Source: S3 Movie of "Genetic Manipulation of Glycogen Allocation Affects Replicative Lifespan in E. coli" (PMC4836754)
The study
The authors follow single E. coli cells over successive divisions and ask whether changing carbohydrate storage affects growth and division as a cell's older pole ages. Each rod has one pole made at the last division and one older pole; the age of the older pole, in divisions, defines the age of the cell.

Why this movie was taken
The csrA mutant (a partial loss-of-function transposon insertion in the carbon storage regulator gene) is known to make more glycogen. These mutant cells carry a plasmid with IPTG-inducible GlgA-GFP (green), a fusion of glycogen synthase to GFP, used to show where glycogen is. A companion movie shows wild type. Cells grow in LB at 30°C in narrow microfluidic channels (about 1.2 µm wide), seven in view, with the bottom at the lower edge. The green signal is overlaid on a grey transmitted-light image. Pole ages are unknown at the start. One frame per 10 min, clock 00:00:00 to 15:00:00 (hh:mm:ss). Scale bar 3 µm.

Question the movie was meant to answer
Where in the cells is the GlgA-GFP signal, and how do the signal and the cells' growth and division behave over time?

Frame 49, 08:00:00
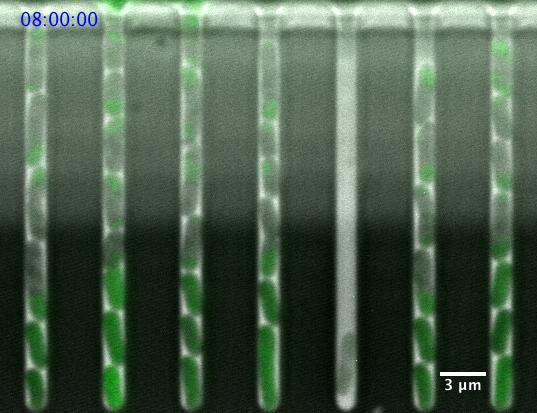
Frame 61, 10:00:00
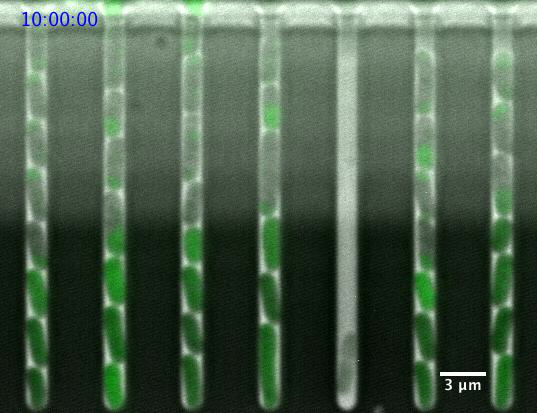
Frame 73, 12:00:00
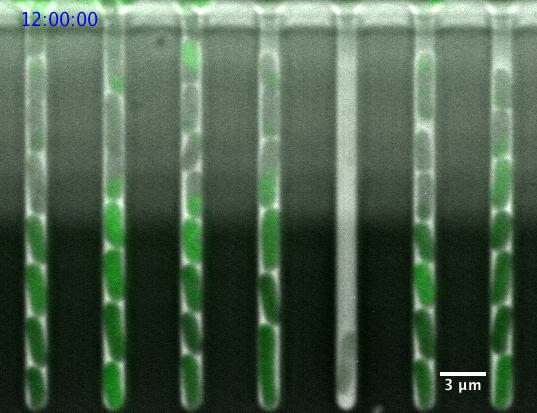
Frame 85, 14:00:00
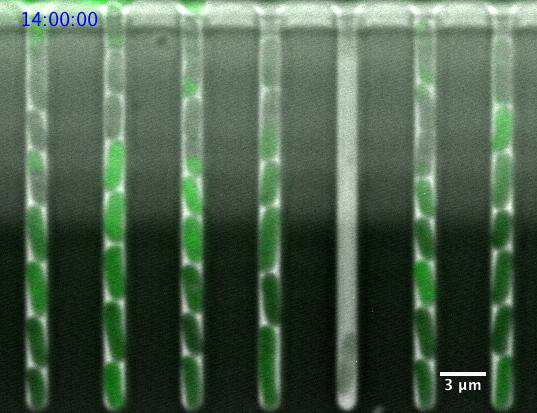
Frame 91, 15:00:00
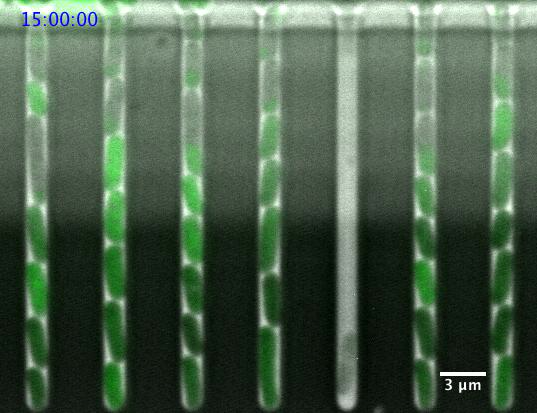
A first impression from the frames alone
A lineage next to the stack escapes by passing its deposit outward. Seen: a faint mass lies near mid-cell at 13:40, then at the inner daughter's outer, newer pole by 14:00. The cell grows fast, and the next division puts the mass in the outer daughter, leaving a nearly clear cell against the stack. This reverses the usual order, in which the inner daughter keeps the mass. Inference: a deposit formed at mid-cell, or came loose from a pole, and the septum happened to leave it on the other side. Deposit location rather than lineage position would then decide which daughter is renewed. It is one case and the clear daughter is followed for only 10 min.

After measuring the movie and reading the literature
Clump starts mid-cell, leaves with outer daughter
In a glycogen-overproducing E. coli mutant, a green storage-sugar clump was seen four times, three in one channel, to start away from the old end of a cell beside the stalled stack and leave with the outer daughter; in the case reported here a new clump was already rising at the old end of the cell left behind, so lasting renewal is not shown.

What cannot be tested comes first. DNA is unlabelled, frames are 10 min apart and the movie ends one frame after the key division. Whether the inner lineage 'escapes', and why the mass formed where it did, are therefore open.

What is seen is sound. In channel 1 a GlgA-GFP mass appears at about 12:40 in the cell beside the stack. At 13:10-13:40 it sits at 0.47-0.49 of cell length; after the division seen at 13:50 it lies near the inner daughter's new pole. It grows about fivefold while the cell elongates at the same rate as in the previous cycle. At 14:50 a short (2.2 um), signal-filled outer daughter has been cut off, leaving a 4.8 um inner daughter. Tracing septa makes the inner pole the older one, so this departs from the usual order.

It is a minority route. In an approximate tally the inner daughter got more signal in 59 of 65 comparable divisions; the three retained clear exceptions are all in channel 1. By eye I count four outward-passing events, in 2 of 6 channels: channel 1 frames 30-39, 74-80 and 77-91, and channel 3 frames 62-69. It was not established in 3 other movies, of which only wild type carries the label.

The wider reading is weak. First, the inner daughter is not clear: signal at its older pole rises to 17 units by 15:00 while the stalled cell below is steady. Second, inner lineages after two earlier events divided again (tracked births at 44, 50, 54; and 72, 78) and then stalled. That fits a delay at most, with no comparison group. Third, the short, non-growing outer daughter occurs in 1 of 4 events; two others divided evenly, and in the fourth the inner daughter was shorter while the deposit-bearing outer one kept growing. So a deposit that moves the septum is possible, not shown.

The simplest cause, inferred, is that glycogen collects where the nucleoid is not: usually the old pole, sometimes mid-cell. Pole geometry does the rest. Protein aggregates follow this rule, Hns-GFP is excluded from old-pole cells of this mutant, and glycogen pushing nucleoids and off-centre division is published.

The source paper says old poles are preferred, and shows averages and one typical montage; small, bright cells that stop are in S6. The mid-cell route is not described in what I read. What is left as new is a small exception to a known rule. A GlgA/Hns two-colour movie at 1-2 min intervals, following both daughters for two hours, would test the rest.

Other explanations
1) Deposit loose from the inner pole: about 8%; 10-min sampling leaves it open, but no inner-pole mass above about 3 units preceded it. 2) Outer pole really the older: about 3%; inner pole made about frame 71, outer about frame 83. 3) Overlap, focus or compression artefact: under 3%; steady track over more than 10 frames, septa seen in grey, no repeated frames. 4) Off-centre division by chance, unrelated to the mass: about 50%; 1 of 4 events, and tracked fractions reach 0.28 at the 5th percentile. 5) Plasmid GlgA-GFP clumping rather than glycogen: about 20%; not tested, though micrographs without the fusion show polar granules.

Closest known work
Nearest: PMC12706056 (EMBO J 2025, opened by passages): glycogen builds up at the old pole by inheritance and synthesis, pushes nucleoids and is proposed to move division off centre; cites csrA. Left as new: single cases of a mid-cell deposit going to the new pole and out with the outer daughter. PMC4836754 (source, opened): same strain and reporter, old-pole build-up; this route not described. PMC3636022 (2013, opened by passages): protein aggregates at poles and mid-cell by diffusion and nucleoid crowding; same place rule, other material. PMC12802146 (mBio 2025, opened by passages): relative aggregate size sets growth decline; protein, old pole. PMC546039: search opening only.

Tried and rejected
Rejected: neighbour overlap; unusually fast growth; 'one case'. Candidates in channels 4 and 6 dropped: the mass lies at the inner pole of the outer cell. Channel 2 frame 22 dropped: not beside the stack. My first report said the channel 3 inner daughter 'stalled anyway' and leaned on a deposit-moved septum; the tracking shows two further divisions first, and the other three events do not show a short outer daughter, so both are corrected. Results against: 59 of 65 keep to the usual order; where the outer pole was older the inner daughter still had more signal in 13 of 24, so the tally or the old-pole rule is weak in young cells. Outer daughters that received a mass often grow: channel 1 frames 39-42 about 51 -> 75 px (by eye), frames 80-82 about 45 -> 67 px. Hns-GFP kymographs cannot show deposits. Automatic ages and septa are approximate.

